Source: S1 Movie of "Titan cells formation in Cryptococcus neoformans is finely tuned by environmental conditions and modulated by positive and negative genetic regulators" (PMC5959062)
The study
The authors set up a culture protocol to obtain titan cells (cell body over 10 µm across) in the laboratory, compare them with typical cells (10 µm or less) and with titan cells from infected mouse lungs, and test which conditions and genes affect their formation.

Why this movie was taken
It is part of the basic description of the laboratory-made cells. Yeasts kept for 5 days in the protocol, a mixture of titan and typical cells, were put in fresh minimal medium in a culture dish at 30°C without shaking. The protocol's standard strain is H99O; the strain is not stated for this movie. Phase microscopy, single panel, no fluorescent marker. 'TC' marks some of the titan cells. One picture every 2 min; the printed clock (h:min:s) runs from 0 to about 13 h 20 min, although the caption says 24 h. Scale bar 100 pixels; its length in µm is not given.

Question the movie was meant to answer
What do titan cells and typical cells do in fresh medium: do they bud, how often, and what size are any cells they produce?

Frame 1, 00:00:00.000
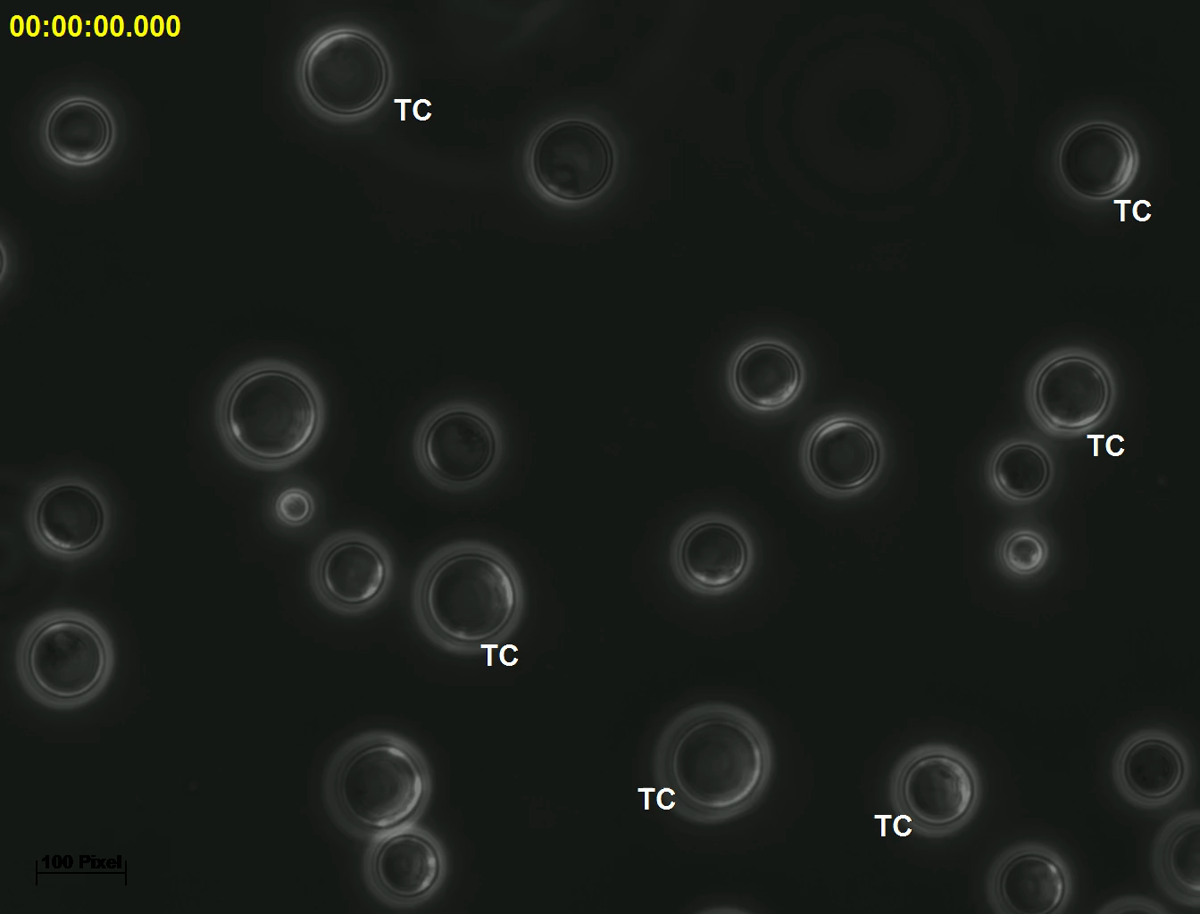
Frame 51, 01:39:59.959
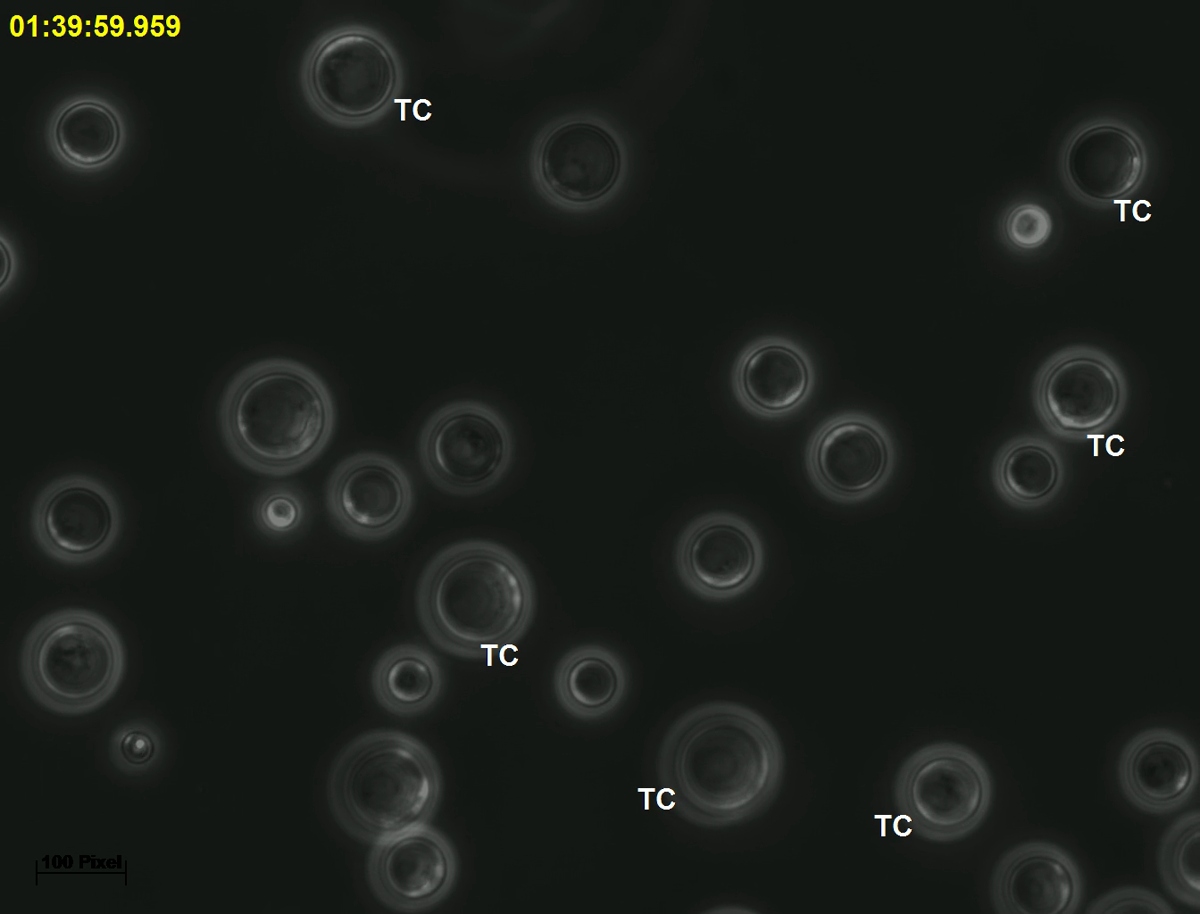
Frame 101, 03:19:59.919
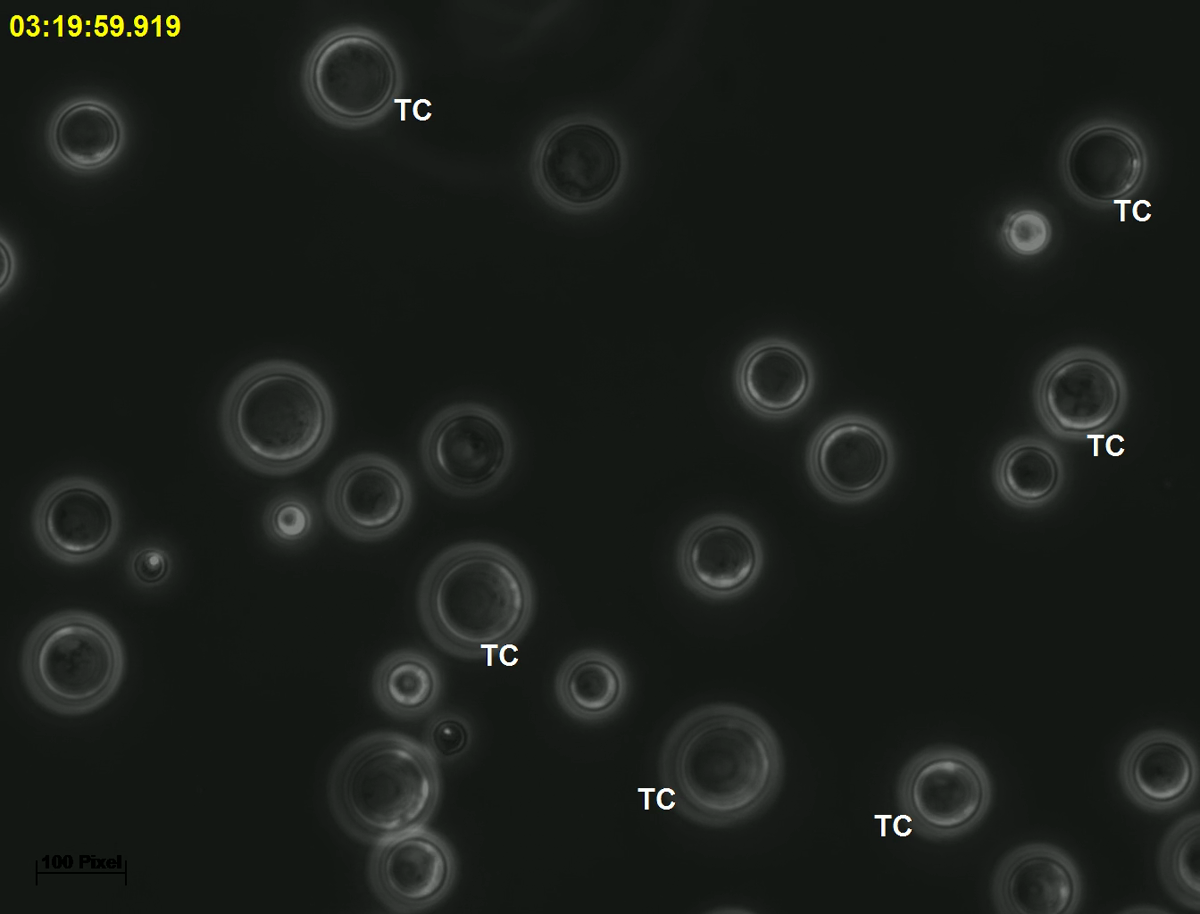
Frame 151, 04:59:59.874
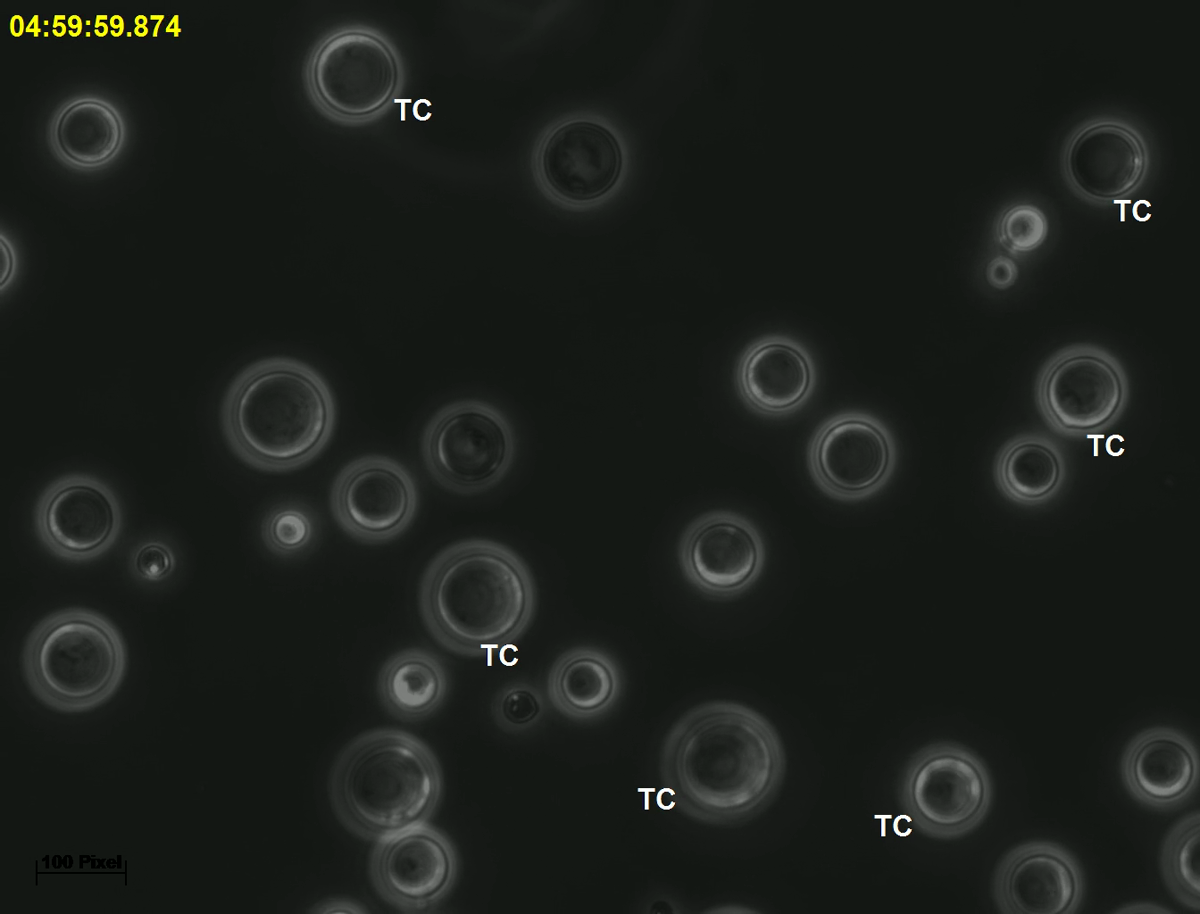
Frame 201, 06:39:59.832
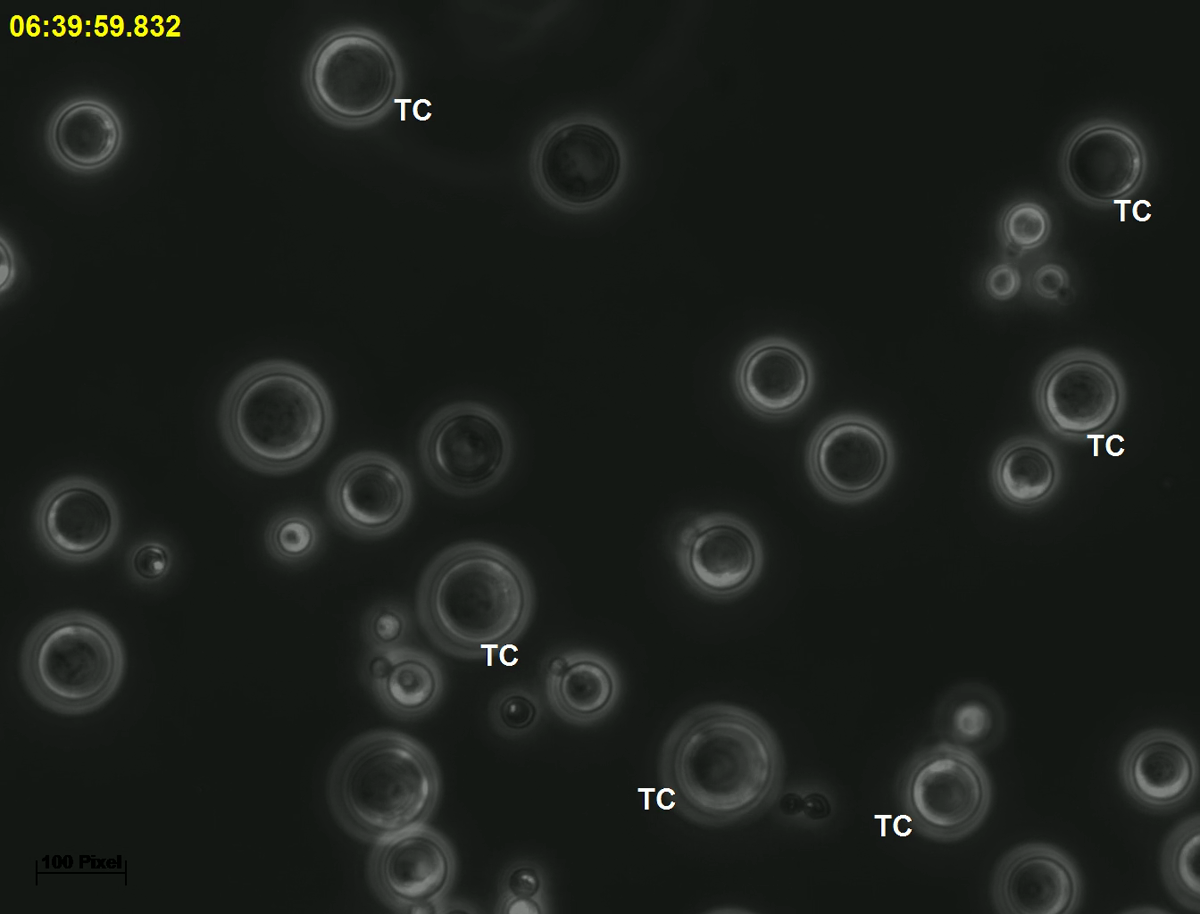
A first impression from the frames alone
Lag length is individual and does not follow cell size: two similar tiny bright yeasts start budding about 6 h apart. The notes guessed that small dense cells leave lag first because they need less rebuilding. The contact sheets argue against that. One tiny bright yeast buds at about 3 h 14 min. The other, below the largest unlabelled left-hand cell, is also tiny and bright but shows its first clear bud only near 9 h 08 min (frame 275), later than several titans. Among labelled titans the smaller ones tend to start earlier (lower-right 5.5 h, then uppermost and right-hand, then largest and central), but mid-sized unlabelled cells waited beyond 10 h, so the trend fails overall. Age, depth of arrest or reserves may set the exit time (inference).

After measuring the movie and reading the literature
Two small yeasts wake 5.5 hours apart
In one film of yeasts given fresh medium after five days of culture, 21 cells began budding anywhere from 3 to 11 hours later; bigger cells tended to start somewhat later, but size explained only about a quarter of the spread, and the two smallest cells started 5.5 hours apart.

Yeasts that had spent five days in the titan-cell protocol were moved to fresh medium and filmed. The first reader said that the wait before budding is individual and does not follow size, resting the case on two tiny bright cells that started about six hours apart. What sets the wait (age, depth of arrest, reserves) cannot be tested here: there is no marker, and neither other movie is comparable.

The pair is real. The right-hand cell drifts but can be followed, and its bud appears at about 3 h 12 min. The left-hand cell shows no bud or daughters until 8 h 40 min. The gap is 5 h 28 min. They are not equal, however: the late one is the smallest resident, 27 against 32.5 pixels, about 1.7-fold smaller in volume.

I scored 25 residents; 21 budded, at 3.2 to 10.7 h, and four never did. Larger cells tended to start later: rank correlation +0.51, p = 0.018, n = 21, and 0.65 without the late small cell. This is not robust to every test: splitting cells into small and large gives p = 0.105, and among cells above 55 pixels p = 0.09. So 'does not follow size' is too strong, but so would be a firm size rule. Size accounts for about a quarter of the variance, and eight cells of 57-63 pixels started anywhere from 4.9 to 10.5 h. Capsule thickness and distance between cells did not predict onset. Onsets were read by eye, not blind.

The late small cell's diameter stayed flat for about 5 h, then rose about 8% before it budded; the early one rose by a similar fraction within about two hours. I asked whether this is general. It is not: 0 of 17 other budders grew by 5% or more before budding, median +1%, though several of these fits were poor. The smallest cells may therefore need to grow first, as small daughters do in baker's yeast. One daughter born in the movie budded at 23 pixels, which argues against a fixed minimum size but is a single newborn cell.

The source paper uses this movie for minutes per bud and daughter size, not time to first bud. In baker's yeast the matter is known: refed cells differ individually, the smallest daughters are late, slow mothers are slightly larger, and a sizer does not explain mothers (PMC5798409). I found no paper measuring first-bud time for titan and typical cells. This is a new case of a known kind: clear heterogeneity, a modest and fragile size trend, no mechanism.

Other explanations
1. Lag unrelated to size (first reader): about 30%. For: two-group p = 0.105, >55 px p = 0.09, wide scatter at equal size. Against: rho +0.51, p = 0.018, n = 21.
2. Small-cell sizer: sL was late because it was smallest and had to grow, as in S. cerevisiae daughters (PMC5798409). For: 1.7-fold smaller volume; only the two smallest cells visibly enlarged before budding. Against: one daughter born in the movie budded at 23 px, n = 1, though newborn cells may follow other rules, and sL idled about 5 h first. As a contribution to sL's delay, about 35%; as the cause of the spread in cells above 45 px, <5%.
3. Missed early bud or identity swap: <5%.
4. Optical delay from capsule or buds beneath cells: capsule thickness rho -0.02; could shift some onsets by tens of minutes; <10% as main cause.
5. Injured cells making up the late tail: 4 of 25 never bud and F changes internally, but H, M, N and sL did bud; about 10%.
6. Position or local signalling: pairwise distance 0.02; x -0.37 (p = 0.10), y -0.31 (p = 0.17); weak power, <10%.

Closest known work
Nearest: PMC5798409 (opened), S. cerevisiae refed after 7 days and tracked singly to first bud. Small daughters below a critical volume are slow; slow mothers are slightly LARGER (119 vs 101 fL, p = 0.04); 'a sizer cannot account' for mothers; replicative age below 10 has no effect. Same: single-cell time to bud, incomplete size control, late smallest cells, same sign among large cells. Left as new: only the case, C. neoformans with titan cells, n = 21, hours-long spread.
PMC6177259 (opened): S. cerevisiae, mitochondrial form predicts re-proliferation and volume does not; fate rather than lag.
PMC8510536 (opened): C. neoformans stationary cells mostly unbudded 2C; released and filmed; no size-lag result in the passages read.
PMC6687208 (opened): C. neoformans population lag lengthens after hypoxia; no single-cell size.
PMC4822139 (abstract only): E. coli, isogenic cells resume growth at different times.
Searches 19-21, 23-25, 29, 30, 37 gave no paper on time to first bud of titan against typical cells.

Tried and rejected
Hidden bud on sL and identity swap of sR. Capsule thickness and position as causes. A general enlargement before budding: 0 of 17 budders at 5% or more, some fits poor. Automatic bud index: failed its positive control on sL. First automatic diameters of sL, U, V, W were mis-centred and R, H, G were also adjusted by eye; refits for sL, sR, V, W; rho was 0.50 before and 0.51 after. Replication in S2 and S3: not comparable.

